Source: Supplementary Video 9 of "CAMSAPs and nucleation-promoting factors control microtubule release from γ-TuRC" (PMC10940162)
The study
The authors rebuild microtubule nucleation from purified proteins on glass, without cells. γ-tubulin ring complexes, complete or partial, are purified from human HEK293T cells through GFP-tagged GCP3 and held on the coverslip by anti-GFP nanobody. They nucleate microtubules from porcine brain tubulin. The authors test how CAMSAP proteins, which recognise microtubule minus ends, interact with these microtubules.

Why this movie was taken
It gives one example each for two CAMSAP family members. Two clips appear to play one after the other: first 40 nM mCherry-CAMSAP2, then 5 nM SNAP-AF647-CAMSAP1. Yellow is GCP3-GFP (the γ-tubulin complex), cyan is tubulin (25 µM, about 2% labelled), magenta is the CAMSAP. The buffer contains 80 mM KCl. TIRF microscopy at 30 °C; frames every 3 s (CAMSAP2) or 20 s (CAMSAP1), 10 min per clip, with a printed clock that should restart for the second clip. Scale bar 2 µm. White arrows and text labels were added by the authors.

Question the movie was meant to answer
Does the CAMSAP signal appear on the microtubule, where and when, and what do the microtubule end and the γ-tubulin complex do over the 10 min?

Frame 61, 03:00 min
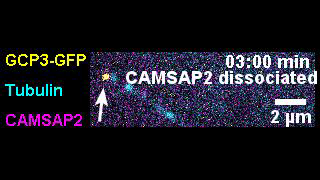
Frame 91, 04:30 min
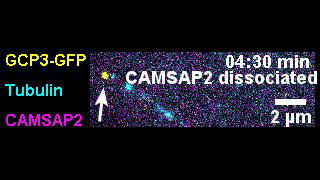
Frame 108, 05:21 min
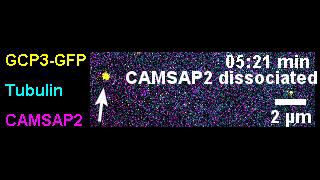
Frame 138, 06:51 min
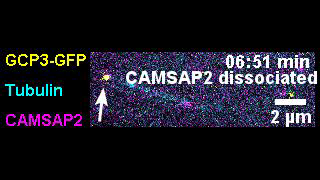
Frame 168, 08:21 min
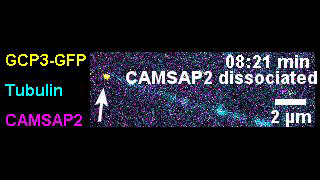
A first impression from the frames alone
The complex restarts growth with almost no lag after its microtubule is lost, as if a hidden stub survived. Seen: the lattice retracts to GCP3 by about 05:12 and GCP3 stands alone at 05:21 and 05:27. Tubulin is back beside it by about 05:33. The new front passes 1.9 µm at 05:39 and 3.8 µm at 06:06, which traces back to the complex at about 05:12. Established: nucleation by isolated γ-tubulin complexes is usually inefficient, and the other GCP3 spots in the field nucleate nothing visible. Inference: growth without a lag fits the complex halting shrinkage and keeping a short stub (a rescue at the cap) better than fresh nucleation. If true, the cap would also act as a rescue point, and CAMSAP visits before and after could be to the same minus end. One event, with a hidden window of about 0.5 µm.

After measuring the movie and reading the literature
Microtubule regrows soon after loss from same nucleator
In one recorded event, a surface-held γ-tubulin complex that had lost its whole visible microtubule showed a new one at the same spot after about 21 seconds of darkness, but the movie cannot tell whether a tiny hidden remnant survived or the complex started afresh.

The tests that would separate a hidden stub from a fresh start could not be run on this movie: waiting times for many complexes in the same buffer, a label-free look at the complex, or a switch of tubulin colour. What follows rests on one event.

The event is real. In the CAMSAP2 clip the lattice disappears from the far end inward, and tubulin near the complex is at background from 05:12. For seven frames, about 21 s, the surroundings stay dark apart from one doubtful frame, while GCP3 holds its position. Tubulin returns at 05:33. A new front runs out at about 4.3 µm/min and, if speed was constant, traces back to 05:15. That near-zero lag is not secure: the later part of the same track is faster and traces back to 05:36, and the same method applied to Video 1 gave two of three starts before the loss itself. The first 1.3 µm reappears in one frame, which fits hidden growth away from the glass, or fast growth, about equally.

A stub longer than 0.3-0.4 µm is unlikely, because the gap is dark there and the new lattice has a different speckle pattern. Closer in, the GFP spot hides everything. The new path differs, but a tethered complex may swivel.

Comparison comes from Video 1. One complex with CDK5RAP2 loses its microtubule three times and regrows it three times, with dark gaps of about 15-30 s, like the 21 s here. The authors call this re-nucleation and say CDK5RAP2 keeps the complex active. So regrowth on this time scale is ordinary for an activated complex. Against that explanation, only about 7% of tubulin-only complexes re-nucleate (Fig. 2f, pooled m = 10), and this clip has no such activator. But tubulin and salt differ, and the clip was picked as an example.

I favour fresh templating by a complex still competent (about 60%) over a protected stub (about 25%), as a judgement. The nearest known work is the source paper itself: Fig. 4a shows this event, empty at 05:15 and regrown at 09:42, without remark, and Fig. 2f counts the class. Only the timing of this one event is added. I found no lag or stub test in the passages I read or by search.

CAMSAP2 signal at the complex may rise again at about 06:15-06:51 under the label dissociated, but unmixing beside a saturated GFP spot is imperfect.

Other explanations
1. Short stub protected at the cap, about 25%. For: trace-back near the moment of loss; low re-nucleation in the tubulin-only control. Against: nothing seen beyond 0.3-0.4 µm; new lattice from there on. Not testable nearer: blue signal in the GCP3 core is 27.1±8.0 in the gap and 25.9±2.4 before, uninformative. The changed path is weak evidence, since a tethered complex may swivel.
2. Fresh nucleation after a true lag of 10-20 s with faster early growth; part of the 60%. For: the simultaneous return and the late-segment rate allow it. Against: whole-track fit gives 05:15.
3. Second complex within the same unresolved spot, or a passing microtubule that lands there, about 8%. Against: lattice starts at GCP3 and stays for 4.5 min; not excluded.
4. Old microtubule left the TIRF layer and returned, about 4%. Against: loss runs from the far end in 2-3 frames, different speckles, new front growing to 10 µm.
5. CAMSAP2-protected remnant or CAMSAP2 seeding, about 3%. For: the paper describes plus-end rescue from a CAMSAP3-stabilized stretch (legend; Video 10). Against: CAMSAP signal is low before and in the gap and rises clearly only about 40 s after lattice returns.

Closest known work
Nearest: PMC10940162 (source, opened). Same: one γ-tubulin complex makes another microtubule after loss, scored as a fraction and shown in this event's own figure. Left as new: only the timing of this one event, and the untested stub idea.
PMC7280788 (opened, keyword passages only): human γTuRC nucleates stochastically and inefficiently and caps minus ends; no regrowth lag in the passages read.
PMC7338055 (opened, keyword passages only): single Xenopus γ-TuRC nucleation; few catastrophes observed there, so regrowth is not addressed in the passages read.
PMC9930161 (opened, keyword passages only): γ-TuRC stays for tens of minutes on microtubules it nucleates; regrowth there is after nocodazole in cells.
PMC3260198 (not opened, search abstract only): rescues at GTP-analogue islands in the lattice, not at a γ-tubulin cap.

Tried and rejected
Duplicate frames and drift: rejected. Residual tubulin in the gap by direction and radius: none beyond 0.3-0.4 µm; the same measure sees the old lattice clearly. Blue signal in the GCP3 core as a stub detector: insensitive. Video 1 front trace-backs: 259 s [103-283], 348 s [308-362] and 478 s [466-485] against losses at 265-270, 350-355 and 465-475 s. Two of three fall before the loss, which is impossible; the fit windows for MT2 and MT3 included a post-catastrophe frame, which biases them early. They are not used as evidence for zero lag, and they warn that the trace-back in the main movie may carry more error than its interval. Dark gaps are used instead. Simultaneous return against linear front: not decisive. chTOG clip lags: measure contaminated by the arrow and crossing microtubules. First angle script failed, rerun in a check. Literature searches for a remnant or rescue at the cap found no direct test.

